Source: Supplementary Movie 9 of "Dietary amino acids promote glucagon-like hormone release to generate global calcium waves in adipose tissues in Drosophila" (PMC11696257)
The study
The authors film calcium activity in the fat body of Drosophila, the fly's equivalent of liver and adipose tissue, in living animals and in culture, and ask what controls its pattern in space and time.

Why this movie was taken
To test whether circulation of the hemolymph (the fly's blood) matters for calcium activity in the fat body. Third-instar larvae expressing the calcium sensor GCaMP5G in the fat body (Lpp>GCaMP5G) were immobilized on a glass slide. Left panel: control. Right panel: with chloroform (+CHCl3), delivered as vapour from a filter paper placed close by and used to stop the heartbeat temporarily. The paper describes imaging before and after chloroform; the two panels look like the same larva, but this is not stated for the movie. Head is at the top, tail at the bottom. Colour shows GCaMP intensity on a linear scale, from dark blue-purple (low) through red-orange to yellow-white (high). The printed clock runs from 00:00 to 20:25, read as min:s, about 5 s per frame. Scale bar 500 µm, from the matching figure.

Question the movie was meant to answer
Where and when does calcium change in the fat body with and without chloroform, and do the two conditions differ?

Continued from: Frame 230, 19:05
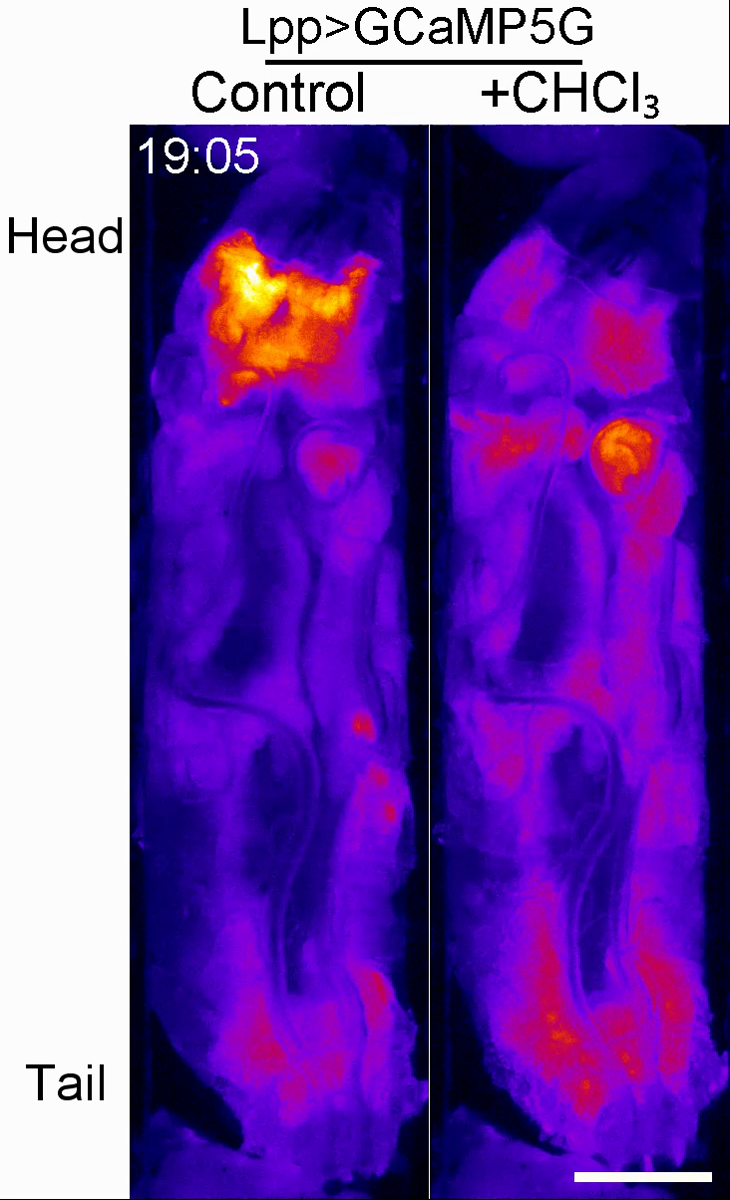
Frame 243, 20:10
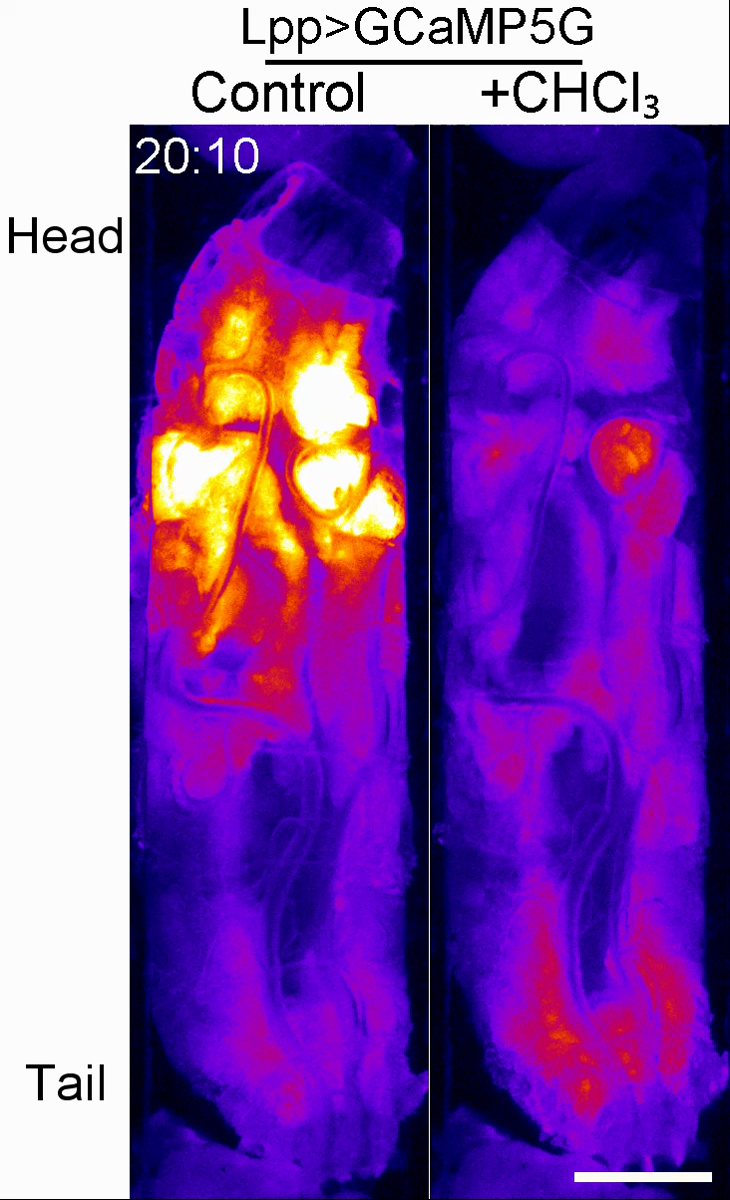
In the control, the sixth episode leaves the head and travels tailward on both sides nearly in step. Lobes on both sides ignite between 19:25 and 19:40 and reach full brightness by about 20:00. One side then extends down medial strips at roughly 15-20 µm/s, absorbing a small group of adipocytes that lit ahead at 19:50; glow from the brightest lobes blurs the edge. Head adipocytes on that side start to recover by 20:10, while the other side stays high. The rounded lobe stayed weakly raised for about a minute and fired fully only as head activity arrived, so its early rise was probably priming rather than the independent trigger I suggested. The slow remnants fade without seeding activity, and the tail nears baseline.

With chloroform, the patch behind the head shrinks to a spot, while the rounded lobe and tail plateau barely change. Six control starts, with five reaching the tail, against no body-length passage make chance timing unlikely. Chloroform thus mainly uncouples regional activity from long-range spread, consistent with a need for circulation but not proof of it.

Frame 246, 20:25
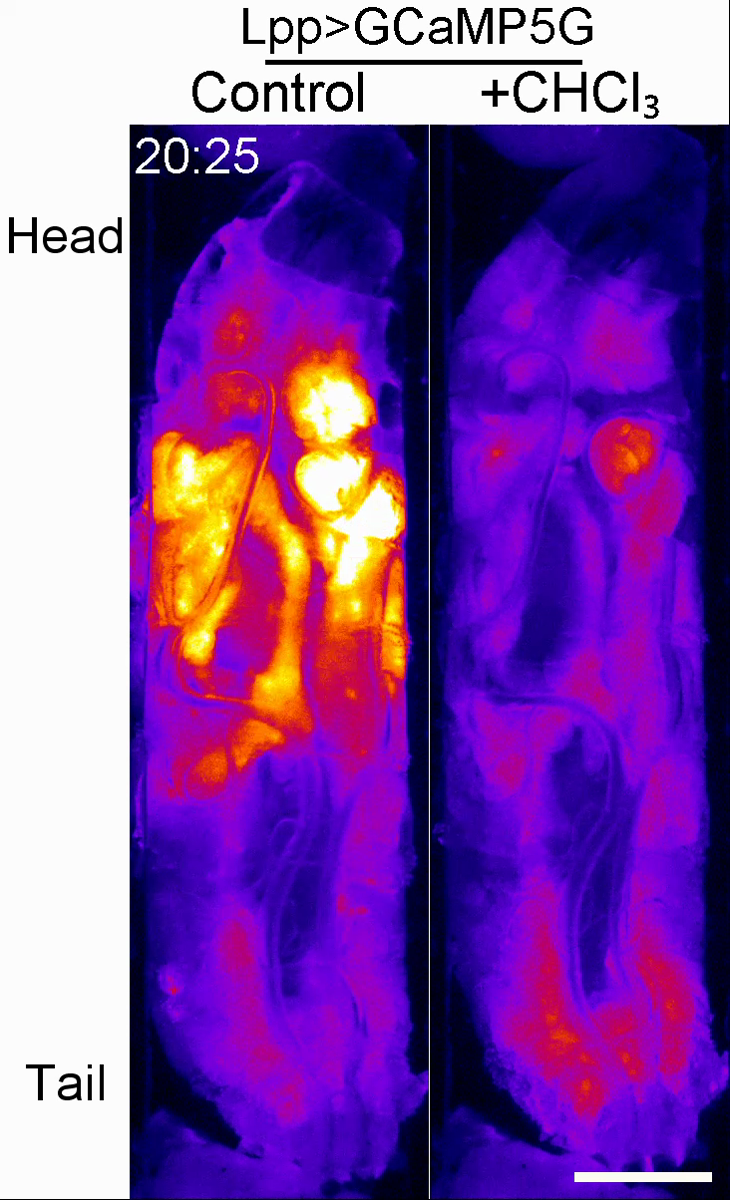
In the control, the fat body's sixth episode crosses into the mid-body on both sides, while head adipocytes on one side fall most of the way to baseline within 15 s and those opposite only begin to dim. The two sides thus advance nearly together but recover separately, suggesting that clearance is set locally. The medial strip's active end moves several hundred micrometres, but a group ahead brightens by 20:15 and is joined by 20:20, so the apparent 30-40 µm/s combines relay with local starts. Activity then appears in the adjoining lateral patch. On the other side, adipocytes behind the rounded lobe fill in turn, near 30 µm/s, with weak foci ahead. The movie ends as the front nears the tailward end of the mid-body, where the third and fourth episodes slowed, so whether it would pause there is unknown.

With chloroform, the rounded lobe and tail plateau do not change, so adipocytes there sustain calcium without sending it on. Whether lost circulation or chloroform itself blocks long-range spread stays unresolved here; restoring flow, or stopping the heart without the drug, would help separate them.

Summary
The fat body's adipocytes raise cytosolic calcium in recurring episodes, reported by GCaMP5G. In the control, one episode is under way at the start and five more begin at the head, near 03:30, 08:05, 12:15, 14:40 and 18:35. Activity then travels tailward, mostly at 10-30 µm/s, with resting tissue behind it. Five episodes reach the tail; the movie ends with the sixth in the mid-body. Small groups often fire ahead and merge with the main region, so local starts and cell-to-cell relay probably combine. Release from the ER and gap junctions would fit, as in Drosophila wing-disc calcium waves [PMC4980486], but are not shown here. Intervals of about 2.5-4.5 minutes suggest that both recovery and trigger timing matter.

With chloroform, adipocytes remain active. An early handover covers about 400 µm by 00:35, and three anterior events follow, from about 01:40 to 04:40, 10:50 to 13:20 and 15:55 to 18:05. The first is strongest and sends sparse groups of active cells into the mid-body before dying out there; later events barely leave the anterior lobes. The tail and rounded lobe hold long elevations.

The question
The conditions differ clearly. Control activity repeatedly passes from head through mid-body to tail: it is anterior at 05:25, posterior at 11:50, nearly everywhere behind the head at 17:05, and back in the anterior half and mid-body at 20:25. A second untreated larva in this study also repeats body-length tailward episodes. Chloroform activity stays mainly at the ends, and even the early mid-body groups cover less than a tenth of the area seen in the control. No body-length passage occurs in 20 minutes.

Whether circulation matters is answered only partly. The result fits a need for hemolymph flow in long-range spread, but not in local activity. Heartbeat is not visible, and the chloroform larva is almost motionless after 00:20, so nerves and muscles are probably affected too. Related volatile anaesthetics close gap junctions and can release ER calcium [PMC9409107]; chloroform might do the same. Passive drift seems too slow to set the pace: in another larva from this study, one tracked fluorescent spot moved tailward by about a third of a body length in 27 minutes, while calcium crosses the body in a few minutes. One chloroform example shows no reproducibility.

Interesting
First, control tail adipocytes often ignite before the main front arrives (02:20, 06:30, 10:40, 13:40). In the first three episodes one tail lobe fills headward from its own focus, at 12-21 µm/s. The second untreated larva also shows tail foci ahead of its fronts. The tail may have its own trigger, or a signal may reach it by an unseen route. I am confident of the timing, not the cause. Separating the tail lobes by cutting or ligation, or knocking down gap-junction innexins, would test this.

Second, under chloroform the rounded lobe and tail stay raised for many minutes, while control regions rise and fall, although the tail elevation slowly declines after about 02:20. Clearance may be impaired, or release or entry prolonged. The difference is clear, its cause uncertain. Cultured fat body with and without chloroform, plus manipulation of SERCA or IP3 receptors, would separate direct effects from lost flow.

Third, the last two chloroform events start within a few tens of micrometres of each other, five minutes apart, and activity on that side moves headward at roughly 10-15 µm/s, opposite to the control. A local pacemaker group may survive chloroform while the head-tip trigger fails, so activity enters the anterior lobes from the other end. I am confident of the site and direction, not the cause. Recording many chloroform larvae, and ablating that group, would test it.

